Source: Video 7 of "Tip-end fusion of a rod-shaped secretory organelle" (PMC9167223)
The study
The authors film Weibel–Palade bodies (WPB), rod-shaped secretory organelles that store von Willebrand factor (VWF), in primary human umbilical vein endothelial cells (HUVEC). They study how WPB fuse with the plasma membrane after stimulation, and the role of Slp2-a, a Rab27a effector with lipid-binding C2 domains.

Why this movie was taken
It tests a mutant in which five lysines in the Slp2-a C2A domain are changed to glutamines (KQ), so that it cannot bind PI(4,5)P2 or phosphatidylserine. Green is Slp2a-KQ-GFP; red is VWF-RFP, the WPB cargo; overlap looks yellow or orange. Single-panel confocal time-lapse of live cells. Histamine (500 µM), which raises calcium and triggers exocytosis, is added by hand during acquisition; the moment of addition is not marked. The file has 10 frames, played at 5 per second; the real frame interval is not stated and there is no clock or scale bar.

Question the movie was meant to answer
How are the mutant Slp2-a and VWF distributed on WPB, and does either change after histamine?

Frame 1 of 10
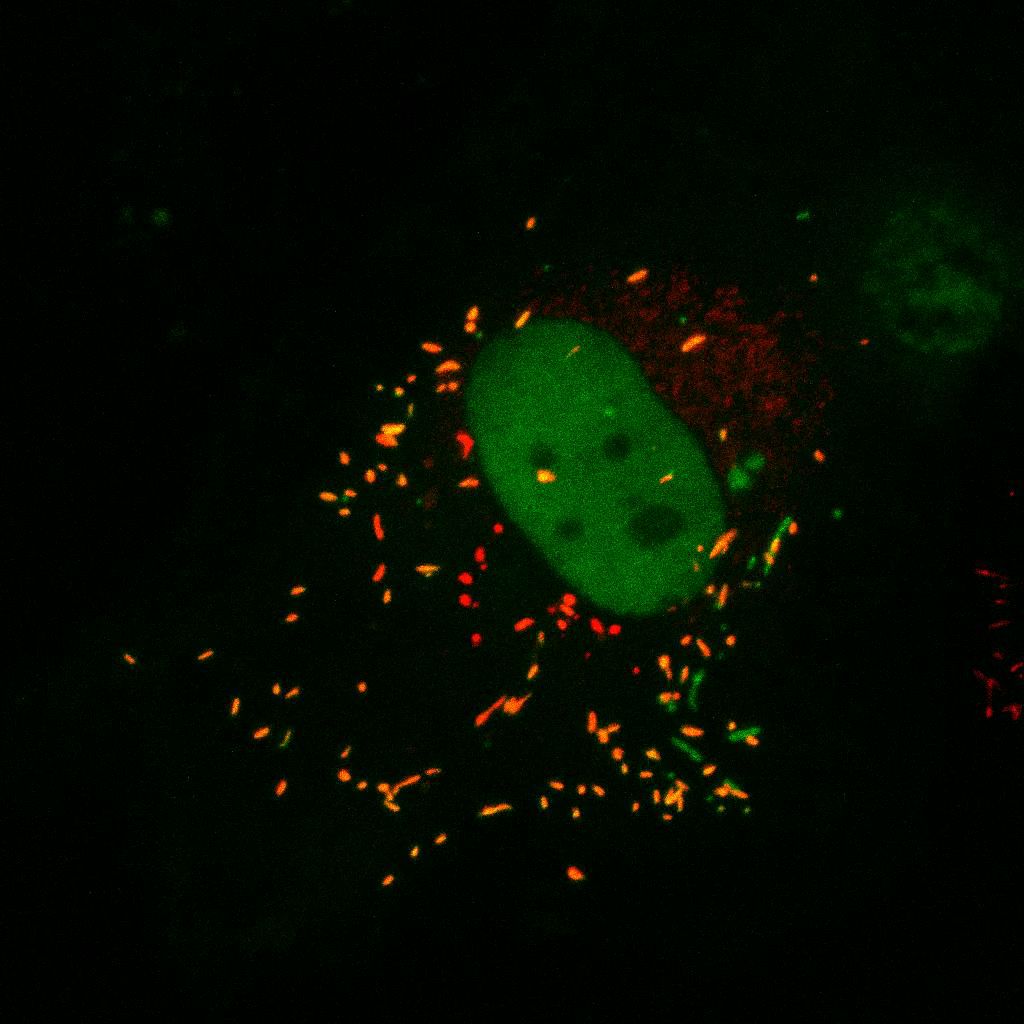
This endothelial cell is holding a stock of Weibel–Palade bodies, rods and short ovals packed with VWF, and most still look intact. From other work, VWF is made in the ER, coils into tubules as WPB form at the Golgi, and maturing WPB acquire Rab27a, which recruits Slp2-a. The C2A domain of Slp2-a can then bind PI(4,5)P2 and phosphatidylserine at the plasma membrane, helping to link the organelle to its fusion site; histamine-evoked calcium drives fusion and VWF release. The KQ mutation removes that lipid contact.

Slp2a-KQ nevertheless sits on most VWF-filled rods, so WPB targeting does not need C2A lipid binding and presumably runs through Rab27a. No Slp2a-KQ outlines the cell edge, as expected without lipid binding, while a large pool fills the nucleus but not the nucleoli. Rounder bodies beside the nucleus carry VWF with little mutant and are probably immature WPB yet to gain Rab27a. The dim VWF mesh on the nucleus's other side is probably ER cargo. A few rods carry mutant without VWF-RFP; they may be older WPB holding only unlabelled VWF. A neighbour's VWF-only rods suggest it lacks the mutant. The cell is probably unstimulated, though histamine timing is unmarked.

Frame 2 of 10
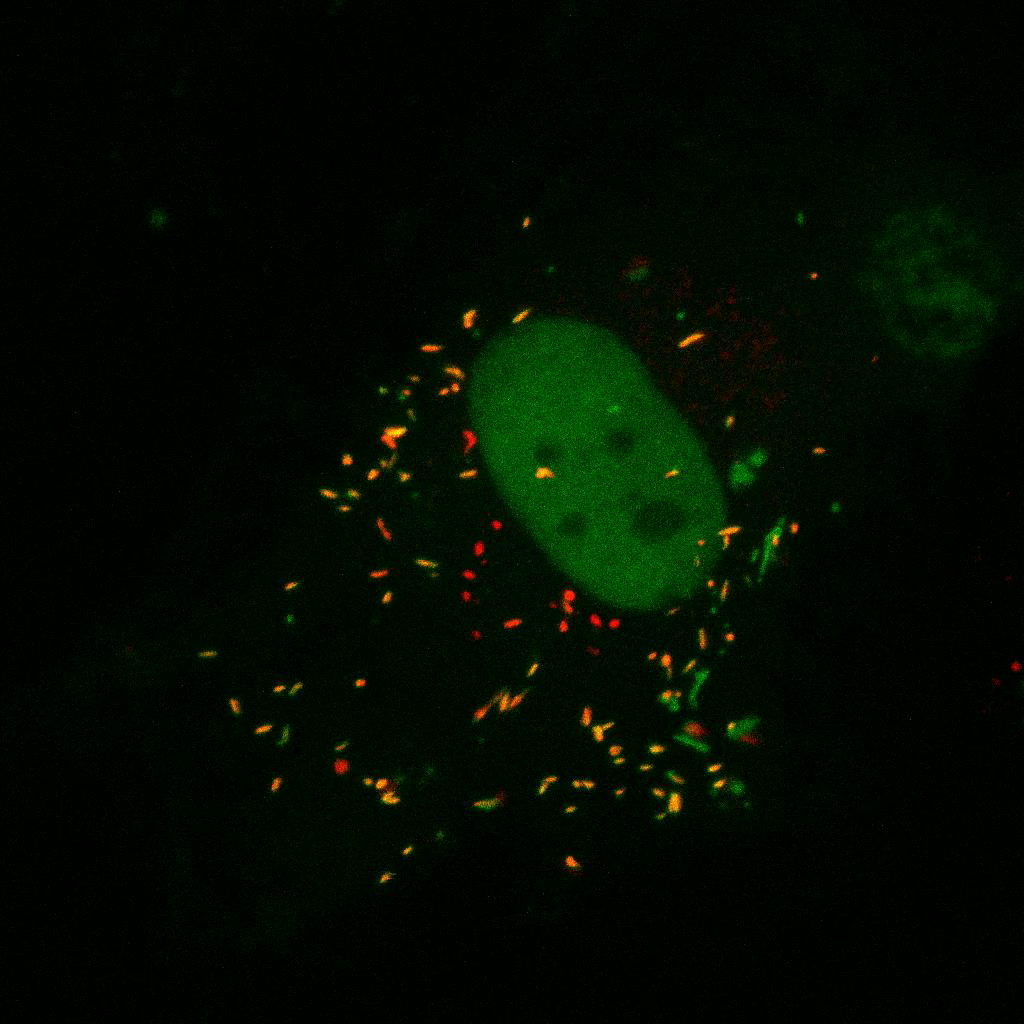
The cell has probably now met histamine, because several Weibel–Palade bodies look as though they have fused with the plasma membrane while most rods remain. Near the lower left edge, a body that carried both labels is now a larger, round, mostly VWF spot. In other work, a fusion pore disorders the VWF tubules, so the rod collapses into a swollen spheroid whose membrane mixes with the plasma membrane (PMC4169479).

Elsewhere Slp2a-KQ spreads as the organelle is lost. Above the nucleus a rod has become a VWF patch beside a mutant patch; the outermost left rod has left a broad mutant haze around a trace of VWF; and to the right of and below the nucleus, mutant has spread into swollen patches that have lost most of their VWF. The mutant may be moving out through the merging membrane, perhaps still on Rab27a, or into the nearby cytosol.

The neighbour's VWF rods have largely gone, which fits a bath-wide stimulus. The VWF-rich perinuclear bodies mostly persist, as expected if immature. A focus shift or bleaching could explain the dimmer ER mesh and some losses.

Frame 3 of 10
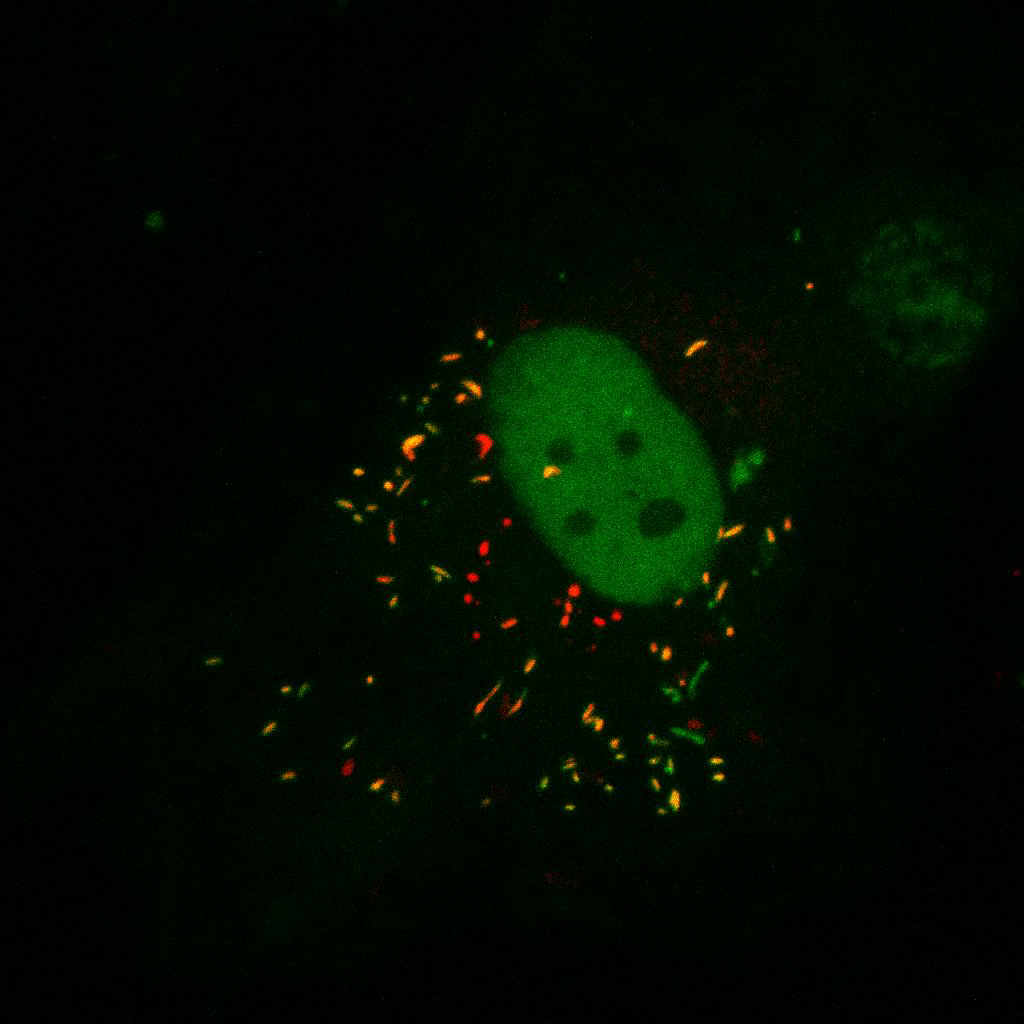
Exocytosis is continuing: the cell shows about a quarter fewer dual-labelled Weibel–Palade bodies, and VWF and Slp2a-KQ separate at individual organelles. Of the three rods crowded below the nucleus, the middle one has become a diffuse VWF patch without the mutant while its two neighbours stay compact, which points to fusion rather than focus loss. The lowest rod has likewise left only a VWF haze, and the rounded lower-left body has dimmed, consistent with VWF dispersing.

Mutant-only rods are lost too. The long one beside the nucleus has become a faint Slp2a-KQ cloud with no VWF-RFP, as expected if it held unlabelled VWF and also fused. The mutant probably spreads from the fused membrane and then disperses; none outlines the cell edge. Surviving rods keep both labels, and the VWF-rich perinuclear bodies persist, supporting their immaturity.

Rods on both flanks have drawn inward, the nucleus is shorter and narrower, and the neighbour's nucleus has moved toward it, suggesting histamine-driven actomyosin contraction. The sharper nucleoli suggest a focal shift, so not every missing rod need have fused.

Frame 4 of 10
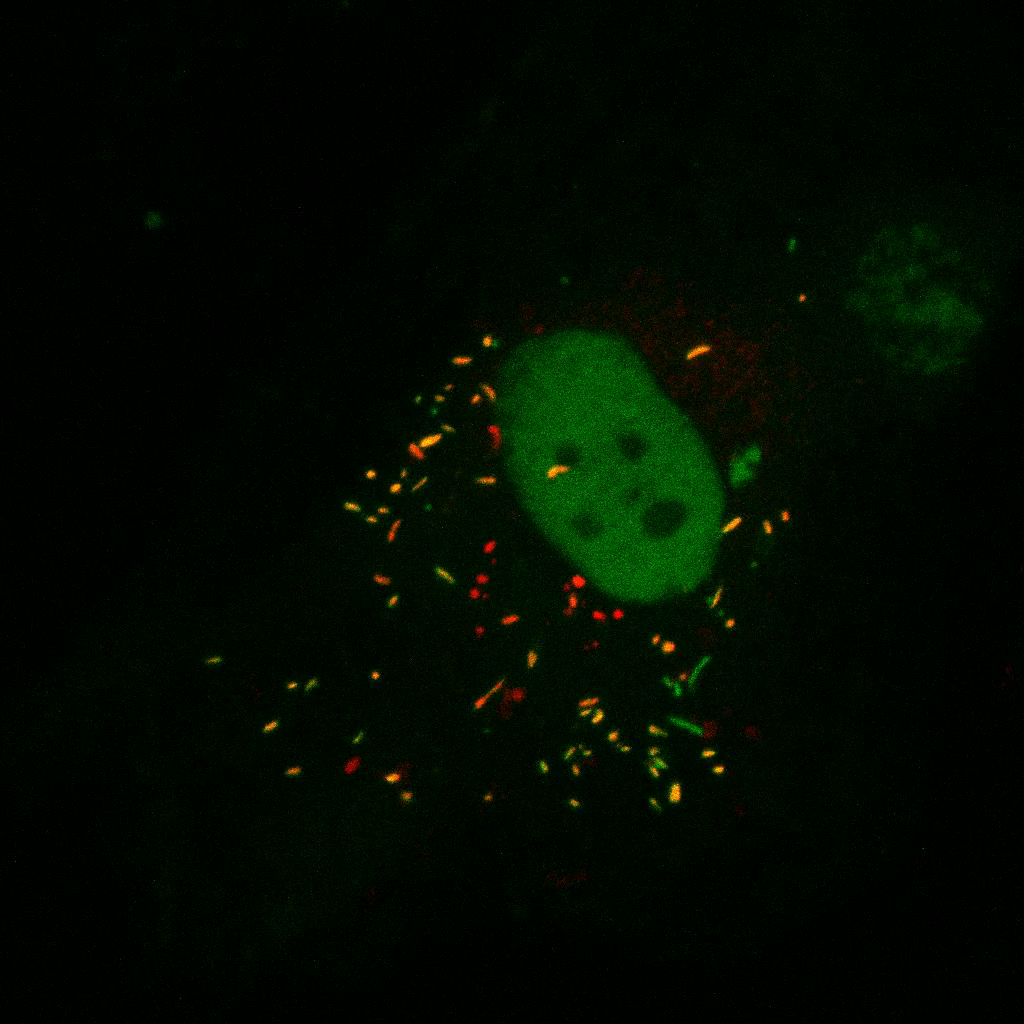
The cell is still secreting, but the number of dual-labelled Weibel–Palade bodies hardly falls over this interval. The clearest new event is in the trio below the nucleus: the right-hand rod, which carried both labels, has become a round, dimmer VWF-only spot beside the older patch, while the long left-hand rod is unchanged. Rounding together with loss of Slp2a-KQ at one body, next to an intact neighbour, again fits fusion rather than a focus change. No mutant is seen around this fused VWF, and the mutant cloud left beside the nucleus has faded by about half, as expected if Slp2a-KQ spreads away from fusion sites quickly, through the membrane or the cytosol.

VWF clears slowly after fusion. The round body at lower left persists, and the VWF patch beside a mutant-only rod has spread and faded, as expected if decondensed VWF lingers at the cell surface. The surviving rods keep Slp2a-KQ, so the stimulus does not strip it from unfused organelles.

Rods around the nucleus have moved further inward and the nucleus is slightly smaller, consistent with continuing contraction.

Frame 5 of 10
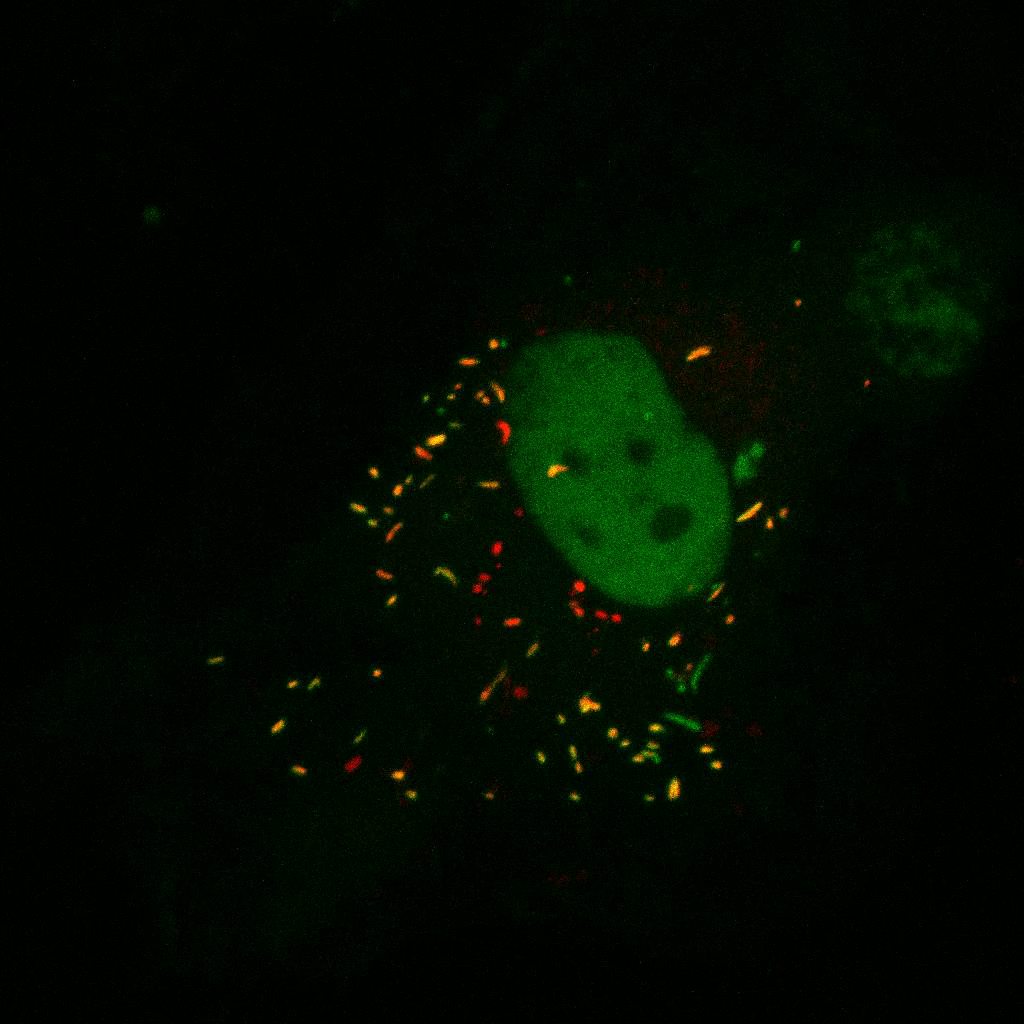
Exocytosis has nearly paused: no dual-labelled Weibel–Palade body clearly turns into a VWF-only spot over this interval. The cell is mainly clearing cargo from earlier fusions. Beside the long rod below the nucleus, the older diffuse VWF patch has dimmed by about half while the newer round one hardly changes, and the patches near the mutant-only rod have faded. This suggests that VWF disperses at different rates from different fusion sites. The rounded lower-left body persists, perhaps because its pore restricts release or its VWF stays anchored; in other HUVEC work, about a tenth of fusions keep a narrow pore that retains large cargo (PMC3843139).

The remaining rods keep both VWF and Slp2a-KQ, and no mutant gathers at the plasma membrane. Lower in the cell, several rods have regrouped into a compact dual-labelled clump, more likely overlap than organelle fusion since neither label is lost.

The nucleus is now indented on its upper right side and has shifted, with rods on its left moving the same way. This looks more like ongoing cytoskeletal remodelling than simple inward contraction.

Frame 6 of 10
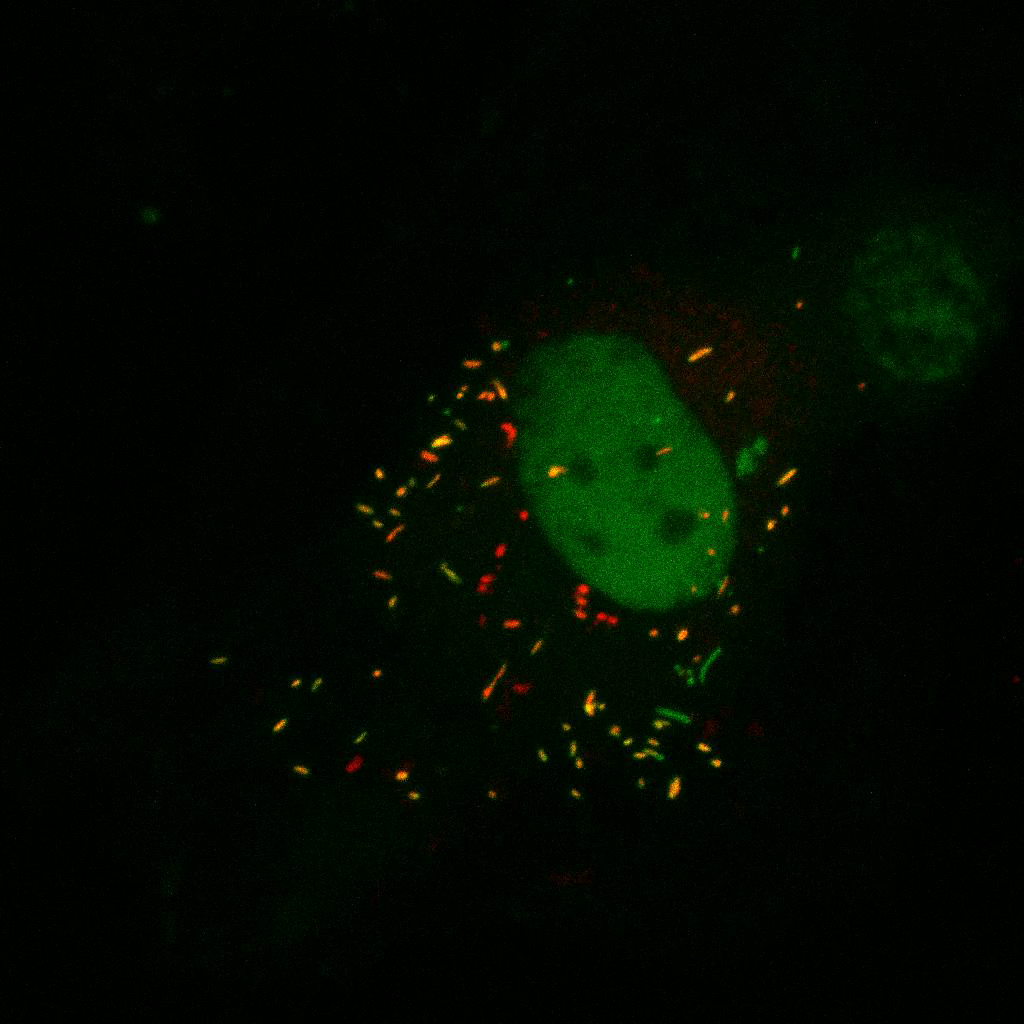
Secretion remains nearly paused: no dual-labelled Weibel–Palade body clearly becomes a VWF-only spot, and VWF released earlier mostly stays where it was. Beside the long rod below the nucleus, the round VWF spot has flattened into an irregular patch at almost the same brightness, so its cargo has changed shape without measurable release. The faint haze beneath it is what remains of the older patch from the middle rod. The lower-left VWF body still persists. No Slp2a-KQ returns to either site or gathers at the cell edge, and unfused rods keep both labels.

Several dual-labelled rods now lie over the nucleus and on its upper right side, while the ER mesh is clearer. These are probably existing WPB brought into the optical section, so some earlier losses may also reflect focus. The rod at the nucleus's right edge has apparently moved outward past two nearly stationary bodies, suggesting individual transport, probably on microtubules.

The lower clump has partly separated, supporting overlap. The nuclear indentation has smoothed out, so my remodelling interpretation now looks weaker.

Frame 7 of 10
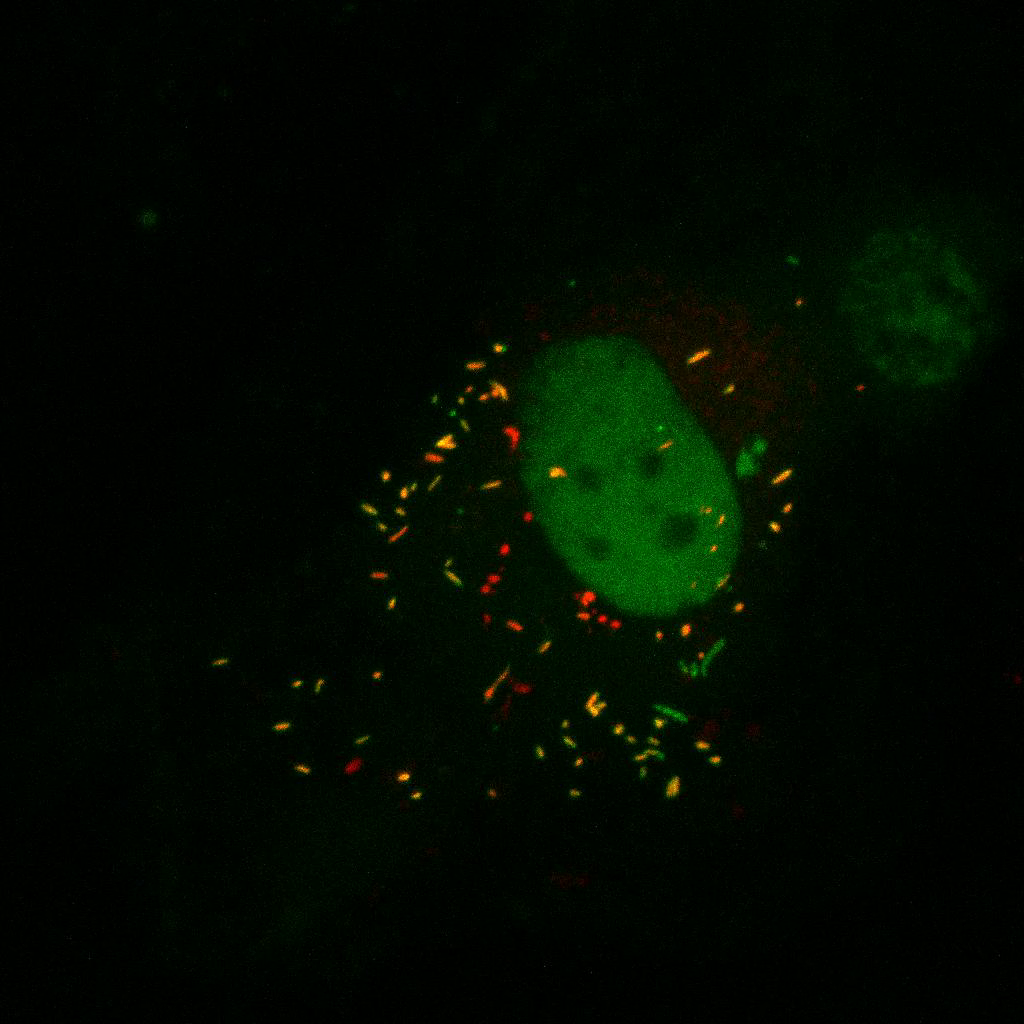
Exocytosis remains paused: no dual-labelled Weibel–Palade body clearly becomes a VWF-only spot, and most of the remaining rods can be matched between frames. In other HUVEC work, histamine causes an early calcium peak followed by a weaker plateau, so the signal has probably fallen below what these organelles need, or the most fusion-ready ones are already spent. The movie cannot separate these.

Cargo from earlier fusions hardly clears over this interval. The VWF spot beside the long rod and the lower-left VWF body each lose only a few per cent of their signal, and the older haze between rod and spot looks slightly brighter, more likely VWF moving or coming into focus than new release. Neither spot regains Slp2a-KQ. Unfused rods keep both labels, so mutant loss still tracks fusion rather than time after histamine.

The rods mostly pivot or shift slightly. The compact body below the nucleus now resolves into a V of two touching rods, supporting overlap. VWF-rich perinuclear bodies regroup without gaining mutant, so no maturation is evident. The mutant-only clumps beside the nucleus also persist, perhaps as aggregates of overexpressed protein.

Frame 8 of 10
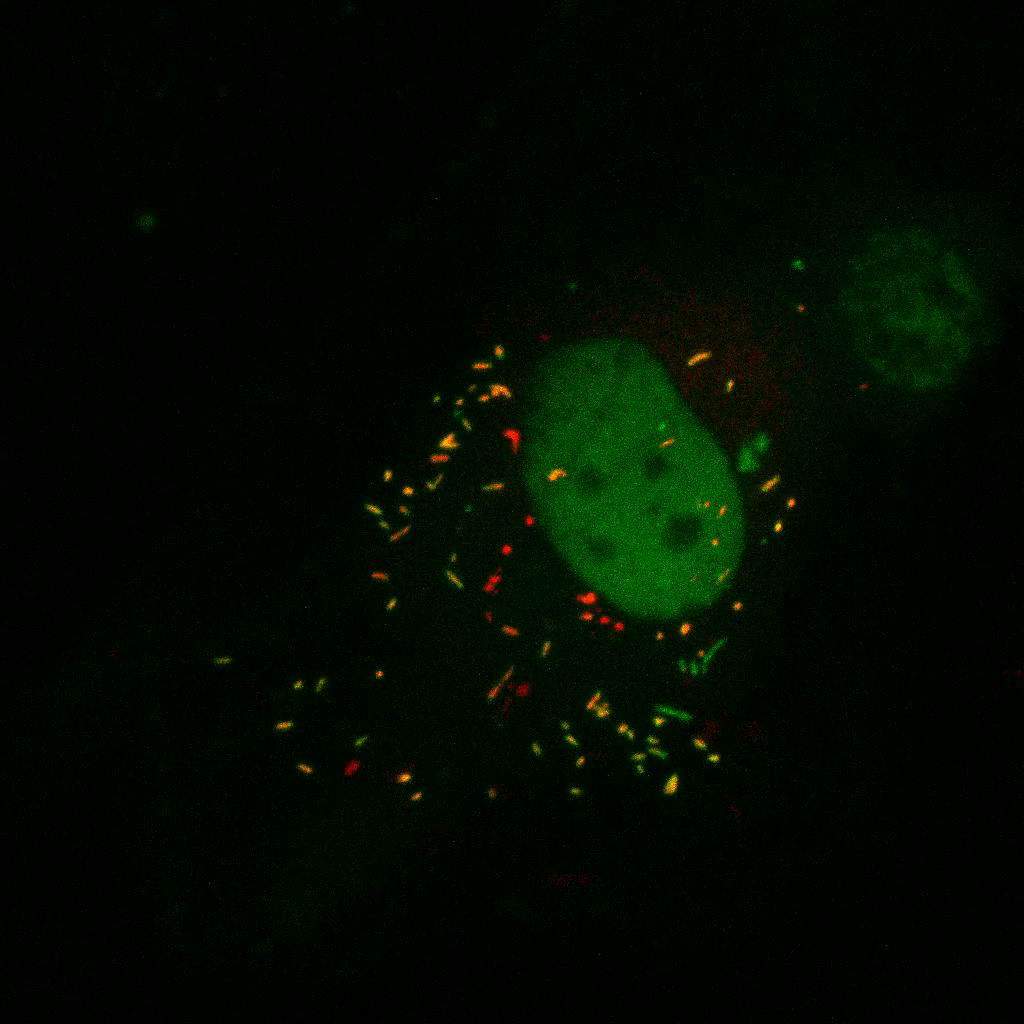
Exocytosis stays paused: every dual-labelled Weibel–Palade body I can follow keeps both VWF and Slp2a-KQ, and none clearly turns into a VWF-only spot. The organelles left behind are still mobile, though. The rod at the nucleus's right edge has moved back toward the nucleus, recovering about a quarter of its earlier outward run while its two neighbours barely shift, which fits bidirectional motor transport of single organelles better than whole-cell contraction. The V of touching rods below the nucleus is opening, and the clump lower in the cell is resolving into separate bodies, again as expected for overlap.

The VWF patch beside the long rod is compact and round again, so its flattening was not steady unfurling. Retained VWF there may be moving or reshaping at the fusion site. The lower-left VWF body also persists, and neither regains mutant. No Slp2a-KQ builds up at the cell edge, so its distribution on unfused WPB remains stable.

